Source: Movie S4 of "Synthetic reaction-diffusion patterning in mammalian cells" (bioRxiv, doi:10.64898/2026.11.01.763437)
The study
The authors build gene circuits in a cultured human cell line (AD-293, a HEK293 derivative, or U2OS; the text does not say which was used here) and film reporter activity in confluent monolayers. In this circuit, BMP4 signalling drives production of BMP4 and Activin; Activin signalling drives Smad6, an inhibitor of BMP signalling.

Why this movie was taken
It is a close-up comparison of matched, rotated crops (240 × 120 pixels) from two conditions. Left, "RD" (reaction–diffusion): full circuit. Right, "Ctrl": Activin signalling blocked with saturating A83-01, leaving only BMP4 self-activation. Cells were held off with Noggin, which was washed out before filming; Palbociclib limits division. Colour shows nuclear (H2B-fused) mCherry from a BMP-responsive promoter (BRE), stabilised by TMP; darker red means more signal. Each panel has its own colour scale, so absolute brightness cannot be compared between panels. Images every 1.5 h, clock 0–60 h. Scale bar 100 µm.

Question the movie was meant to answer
How does BMP reporter activity change over space and time within a small region, with and without Activin signalling?

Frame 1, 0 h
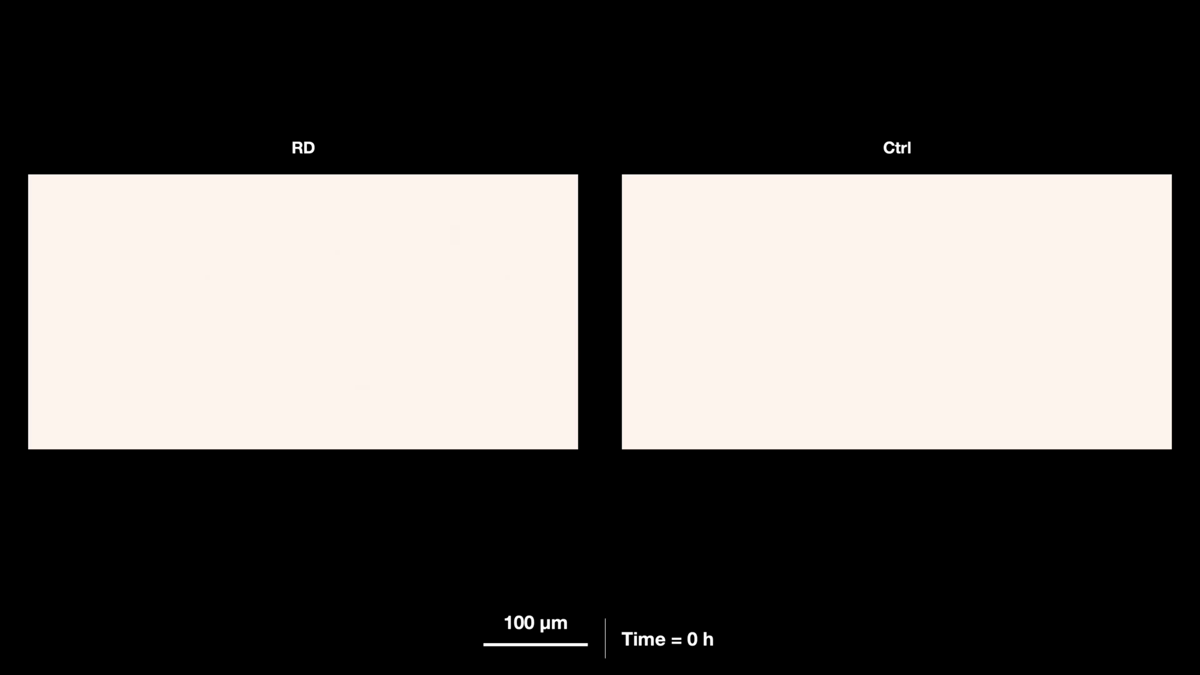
Each cell in this human monolayer carries a circuit that both sends and receives signals. Secreted BMP4 binds its receptors, which normally phosphorylate Smad1/5/8; with Smad4, these enter the nucleus and activate BMP-responsive promoters. Here that response makes more BMP4, so an active cell can recruit itself and its neighbours. It also makes Activin, which signals through Smad2/3 to induce Smad6, a brake on BMP signalling inside the receiving cell. If the inhibition reaches farther than the activation, small differences between cells could grow into separate active and quiet regions. The control tests this: A83-01 blocks the Activin receptor kinase, leaving self-activation without this brake.

At 0 h both populations are essentially off, with no nucleus standing out from the uniform background in either panel. Noggin, which traps BMP4 outside the cell, has held the loop down, and its washout now lets basal BMP4 start it. The cells are presumably there but unseen, since only the BRE-driven H2B-mCherry marks them. Transcription, translation and fluorophore maturation should delay that signal by hours, and TMP-stabilised reporter may outlast signalling, so it reports accumulated response rather than instantaneous Smad activity. Separate scales also mean that weak basal activity, or a difference between conditions, could go undetected.

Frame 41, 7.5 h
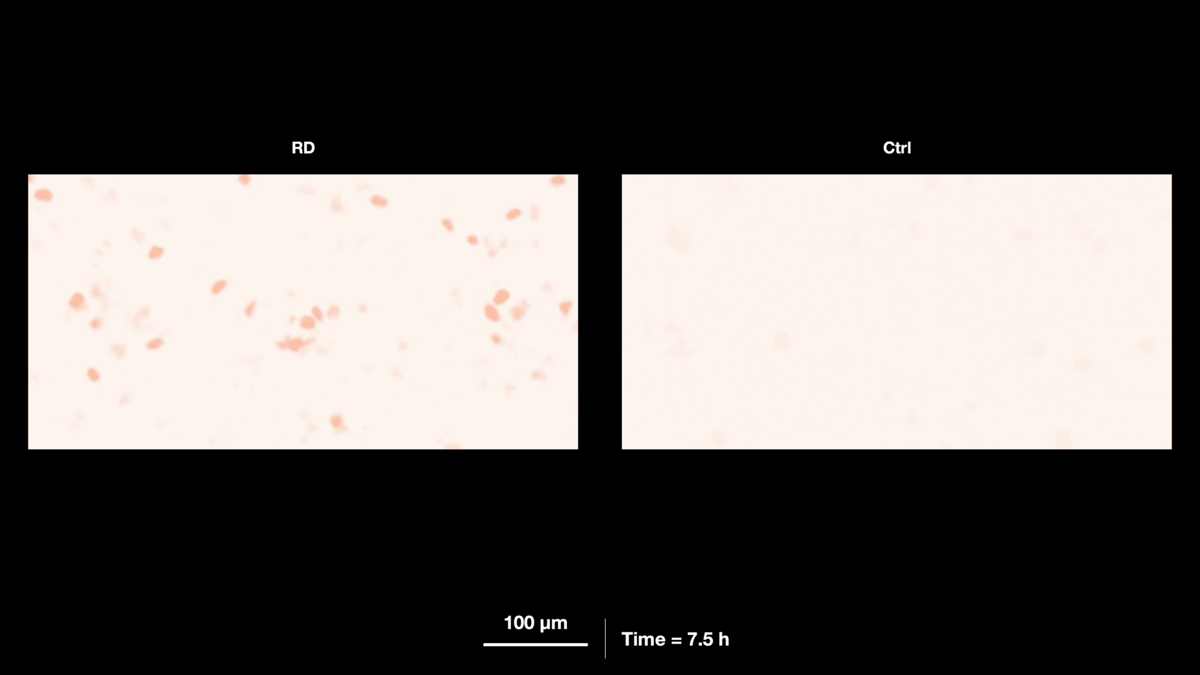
BMP self-activation is under way in the full-circuit cells, but in scattered individuals and small groups rather than as a front spreading across the monolayer. Faint nuclei emerge by 1.5–3 h and darken fastest after 4.5 h. The lag was thus shorter than I implied, perhaps because washout preceded filming. The accelerating rise fits BMP4 feedback, but delayed mCherry maturation could also produce it. Strong and weak nuclei lie close together, so cells probably differ in circuit dose or BMP responsiveness. Local BMP4 sharing may favour the groups, though chance clustering is possible.

Among the full-circuit cells, one elongated nucleus gives way to two small, separating nuclei between 4.5 and 7.5 h, probably a division by a cell already past Palbociclib's G1 block.

The Activin-blocked cells show only very faint nuclei. Their separate scale means this need not be weaker signalling, and uneven early activation does not yet demonstrate Smad6 inhibition.

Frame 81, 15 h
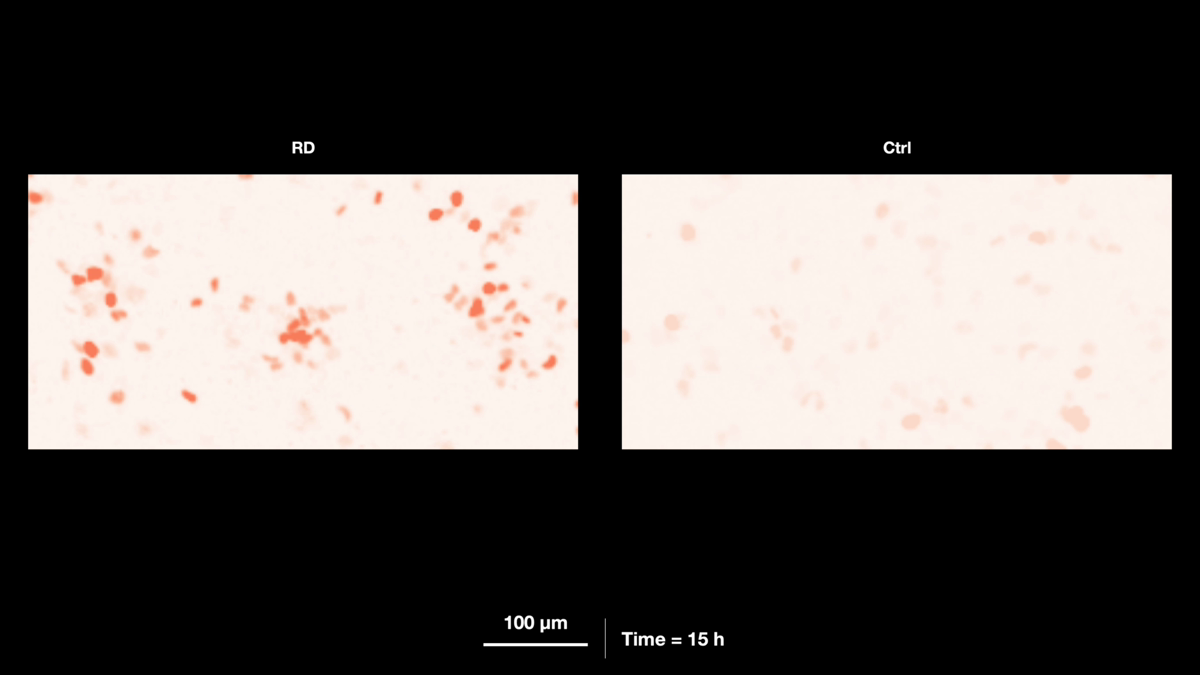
BMP activation in the full-circuit cells is now concentrating into local groups. The early active nuclei darken steadily, and from about 9–10.5 h weaker nuclei appear beside them, building three loose groups roughly 190 µm apart. Cells between the groups stay mostly dim. Recruitment next to strong cells fits BMP4 acting over short distances and makes chance clustering less likely, though shared circuit dose among sister cells could do the same. Nuclei also shift position between frames, so cell movement may help compact the groups.

The quiet gaps are what longer-range Activin inducing Smad6 would produce, but they could equally be cells that BMP4 has not yet reached. One isolated early nucleus, away from the groups, elongates around 9 h and then weakens. Division diluting its reporter, inhibition or lack of neighbour support could explain this.

Activin-blocked cells strengthen gradually, mainly after 12 h, as weak nuclei scattered across the field with little grouping so far. Self-activation there has not yet filled the monolayer.

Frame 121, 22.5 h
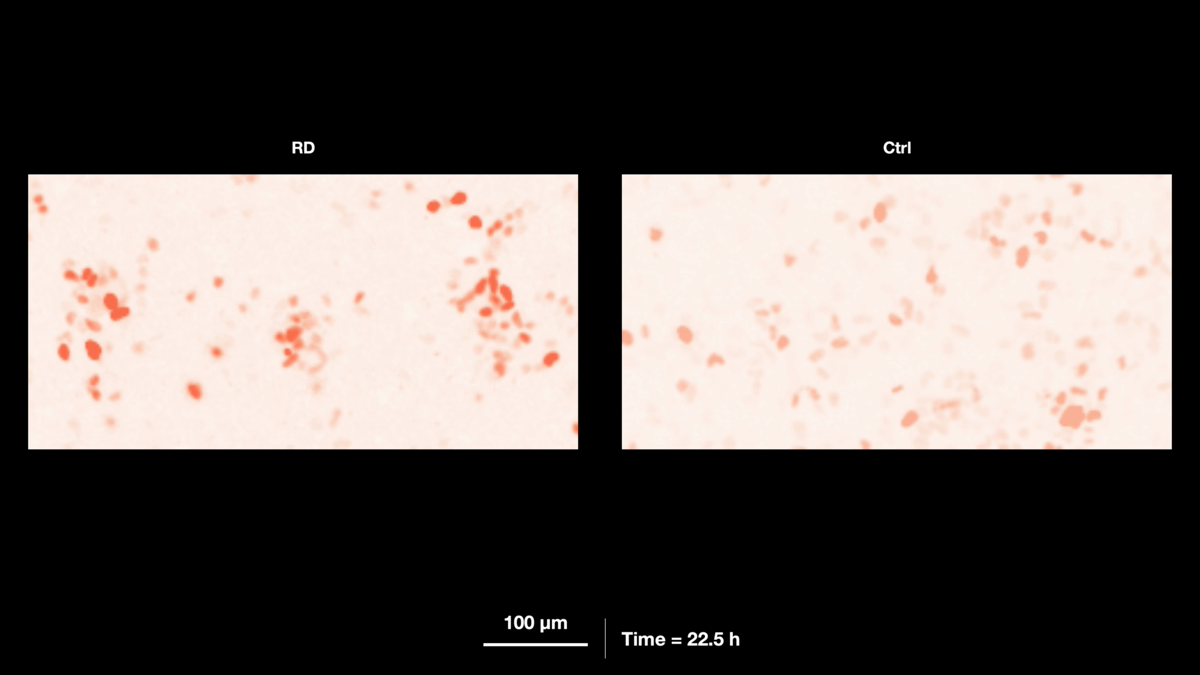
The full-circuit cells have moved from recruitment to holding their pattern: the three active groups stay in place and their strongest nuclei darken little, while most cells between them remain dim. Seven more hours of quiet gaps beside active groups make "not yet reached by BMP4" less likely, and Activin-induced Smad6 restraint more plausible. The slowdown would fit that brake, but reporter production balancing loss or dilution could also flatten the signal. One isolated cell in a gap stays strongly active, so restraint is not uniform; it may respond poorly to Activin.

Some cells still divide: below the outer group that is set back from the crop edge, one nucleus gives way to two smaller ones by 16.5 h and another probably does by 22.5 h, splitting their reporter.

Activin-blocked cells keep strengthening, and new nuclei appear across most of the field, though one corner lags with few visible nuclei. Some now gather around a large, strong nucleus, so short-range BMP4 activation may create groups without Activin. The more telling contrast is whether gaps fill, as they are starting to here.

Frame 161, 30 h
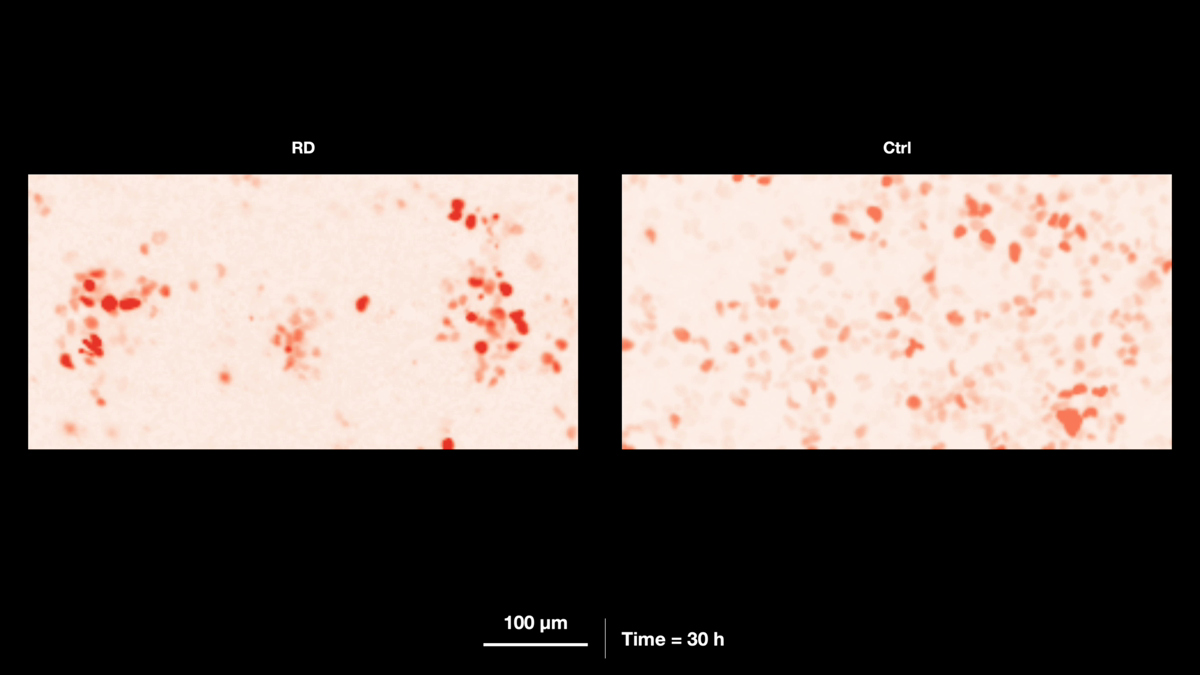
Without Activin signalling, BMP4 self-activation is now filling the field: existing nuclei strengthen and many new ones appear between them. It fills unevenly, dense in one half while the far corner still has only about a third of that nuclear density, as expected if activation relays outward from cells that started earlier. The full-circuit cells keep their gaps, which strengthens the case that Activin, probably through Smad6, confines activation, although separate scales could hide weak activity.

The plateau I described was temporary and incomplete: nuclei in the two outer groups darken again, while the central group fades after about 24 h without dispersing. Its smaller BMP4 source may be losing to inhibition from itself and its neighbours; the decline also requires reporter loss or dilution. Between the central group and its more active neighbour, one weak cell becomes strongly active without recruiting the cells around it, consistent with restrained surroundings.

The isolated active cell I suggested was Activin-insensitive apparently shifted about 75 µm in 1.5 h and then left the crop, so it was probably loosely attached and poor evidence. In the group at the crop edge, a nucleus beside the small outlying cluster scatters into several tiny bodies between 27 and 28.5 h, probably cell death. By 30 h a large strong nucleus in the opposite outer group splits into several pieces, which could be death or abnormal division.

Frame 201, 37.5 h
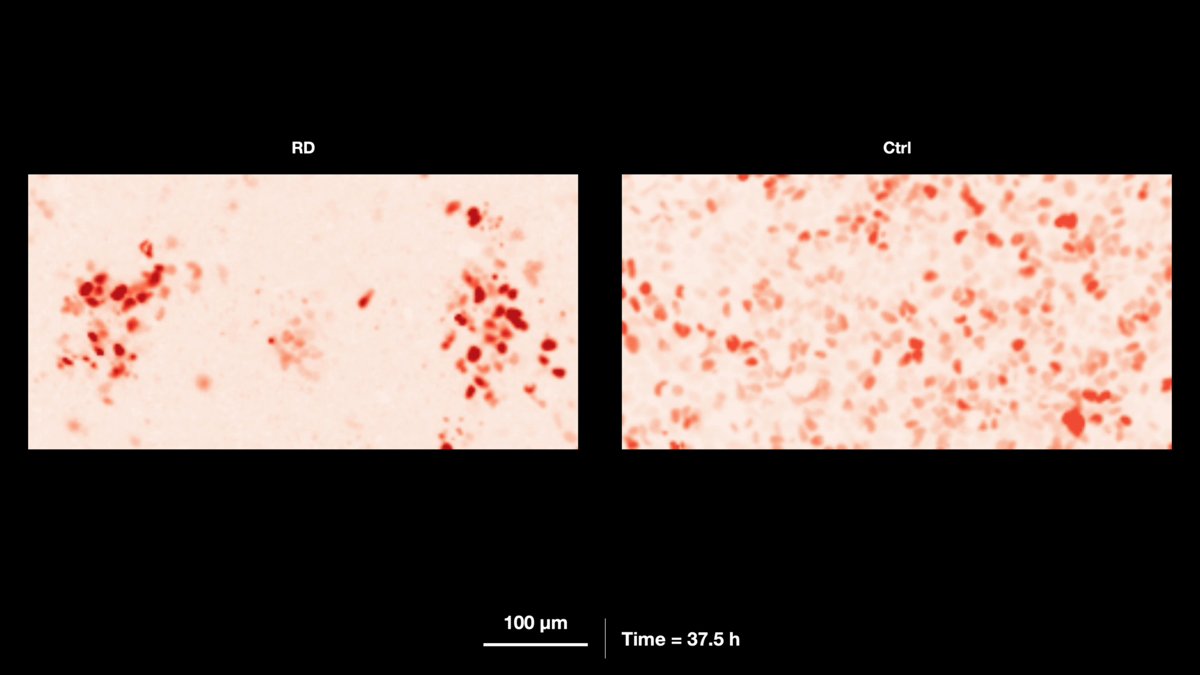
The two outer full-circuit groups are intensifying mainly from within: weak nuclei among the strong ones darken steadily while the wide gaps stay quiet. The group set back from the crop edge also brings up faint cells along its gap-facing flank, where the signal more than triples after 30 h, so BMP4 recruitment still works at a margin. Shared BMP4 probably overcomes Smad6 in and next to a group but not far beyond it.

The central group keeps fading, as a losing source would, although its stabilised reporter would lag any fall in signalling. A compact bright body about 5 µm across persists at its side, probably the condensed nucleus of a dead cell. The solitary strong cell beside the group narrows and still recruits no neighbours. It looks darker, but its total nuclear reporter has slipped by about 14% since 31.5 h, so compaction rather than new BMP response explains the darkening. A weak cell in the opposite gap becomes fainter and more diffuse.

Activin-blocked cells continue the opposite course. Nuclei strengthen across nearly the whole field, and the late corner now catches up in density, making an uneven mosaic. Competent cells are therefore widespread, so a lack of responsive cells is a less likely reason for the full-circuit gaps. A83-01 also blocks TGF-β receptors, so Activin is not strictly isolated.

The large nucleus that split at 30 h is followed by three separate strong nuclei by 33 h, making division, perhaps multipolar, more likely than death.

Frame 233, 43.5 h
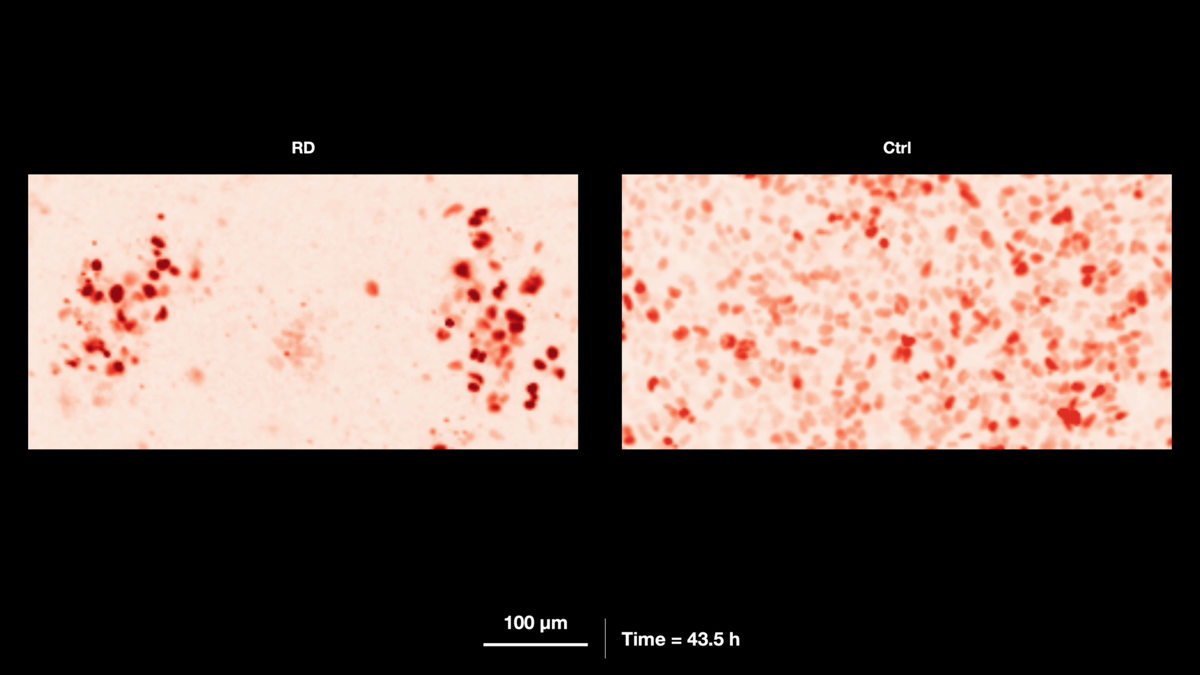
Both outer full-circuit groups are now recruiting cells at their margins. In the one at the crop edge, between 39 and 43.5 h, a faint cell strengthens in the space separating its main body from a small outlying cluster, while weak cells on its outer flank become strongly active. In the opposite group, faint cells on the gap-facing flank become strong over the same hours. BMP4 from nearby active cells probably overcomes Smad6 restraint in such positions. Nuclear compaction could explain some of the darkening in one large, pale nucleus. Recruitment stays local: the wide gap around the fading central group remains quiet.

The solitary strong cell in that gap becomes broader and paler by 40.5 h, then rounds up again. Spreading in a flatter nucleus explains part of the paling, but its total nuclear reporter is now about a quarter below its level at 31.5 h and did not recover on rounding. Without a division to share it, production has probably fallen behind loss, as weakened BMP signalling would cause; bleaching could contribute.

Activin-blocked cells now form an almost continuous active sheet, as weak nuclei strengthen between stronger ones. Unevenness persists, probably reflecting differences in circuit dose or activation time, but broad quiet territories do not form.

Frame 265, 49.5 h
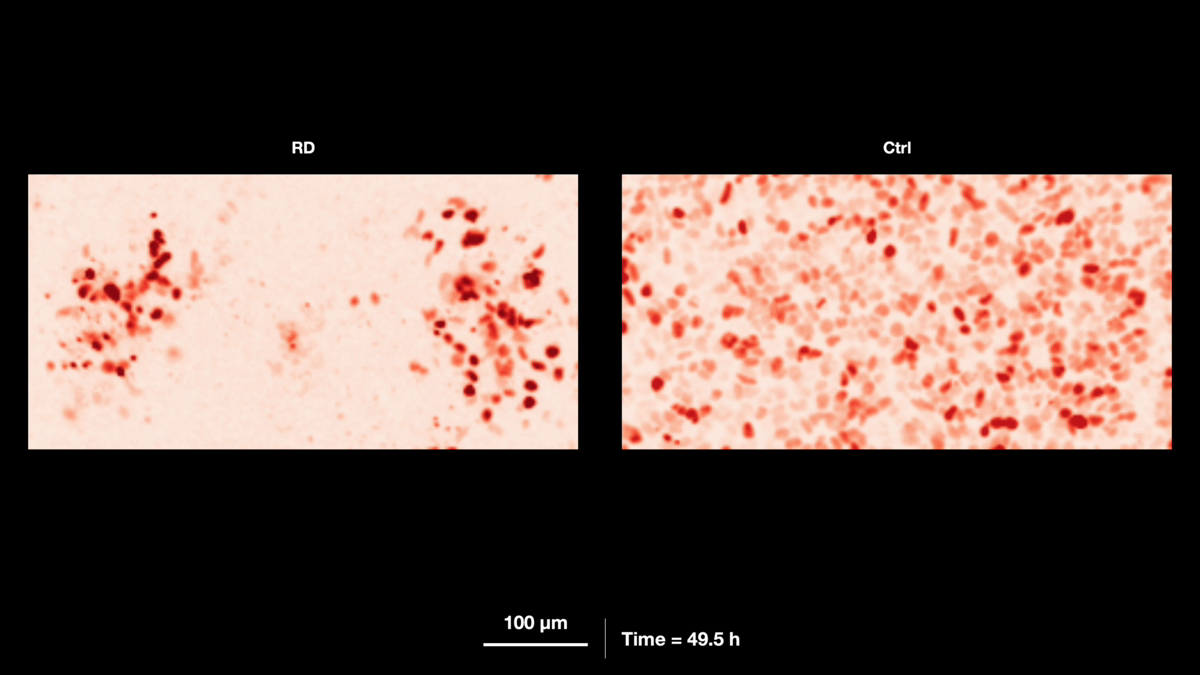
The full-circuit cells are remodelling their two outer active groups without losing the pattern. In the group nearest the edge, a compact strong mass separates into several narrower nuclei by 46.5 h, probably through division, rearrangement of crowded cells, or both. Weak nuclei strengthen on its gap-facing flank, so BMP4 recruitment, perhaps with cell movement, nudges that margin outward by about a cell width or two. The opposite group looks more fragmented, with several small bodies on its far side, yet its total signal and active area rise slightly, so losses there are balanced by cells strengthening elsewhere, including near its gap-facing flank.

The solitary cell gives way to two smaller nuclei by 46.5 h, which then move to about 20 µm apart. Its earlier rounding was therefore probably preparation for mitosis, and two active daughters still recruit no visible neighbours. In the fading central group, two small bodies stand out as the rest dims. One is the compact body carried along since about 30 h, probably dead; a nucleus beside it is newly distinct, through compaction or renewed activity.

Activin-blocked cells continue to strengthen, with more strong nuclei scattered through their sheet.

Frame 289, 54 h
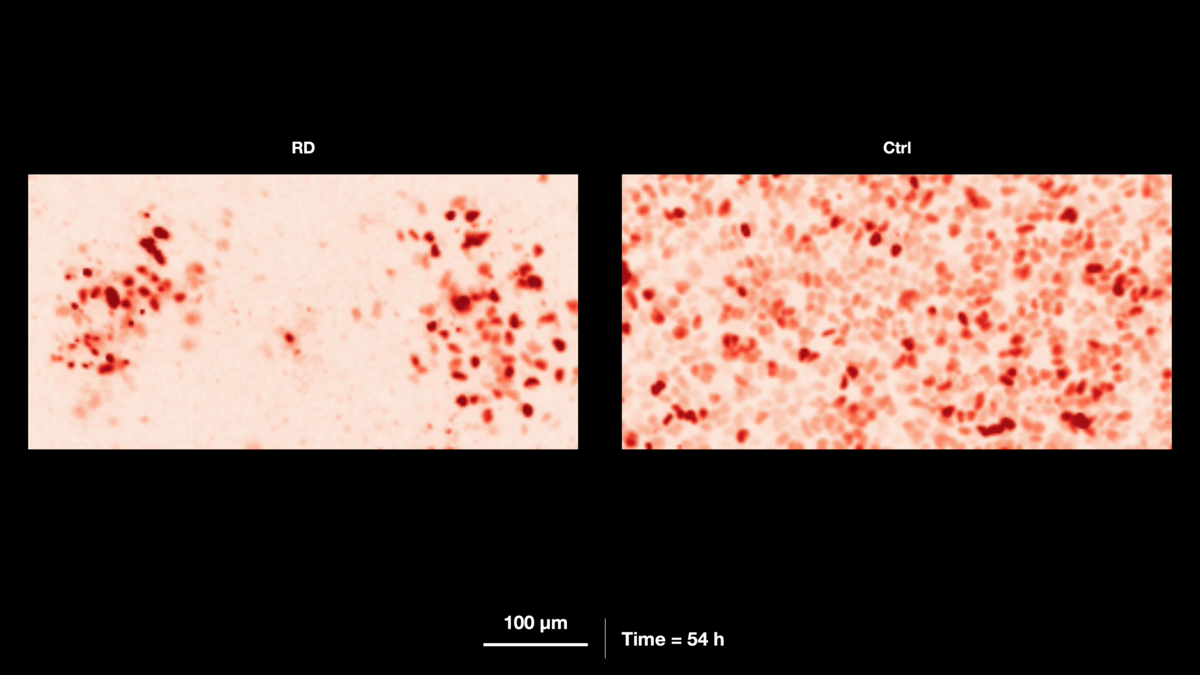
The full-circuit cells are keeping their two outer groups while the active cells spread out within them. In the group nearest the edge, crowded nuclei separate into a more even scatter of strong and intermediate ones, probably through cell movement with some division. Its gap-facing margin gains strength in only a few nuclei. The opposite group stays fragmented, with one strong nucleus on its gap-facing side and only pale ones beyond, so BMP4 recruitment advances slowly there.

The two daughters of the solitary cell fade and elongate by 52.5 h, and are pale at 54 h. Their peak signal falls by over 40% from 49.5 h but their combined reporter by only about 12%, so most of the fading reflects flattening nuclei diluting H2B-mCherry. They still do not rebuild it, as Smad6 restraint would predict. In the fading central group, one compact nucleus becomes steadily stronger. Its total reporter rises modestly as well, so compaction is not the whole story, but its neighbours stay faint and the group does not recover.

Activin-blocked cells remain a nearly continuous, uneven sheet that is still strengthening, at roughly three-quarters of its fastest rate. Self-activation is slowing but has not yet saturated.

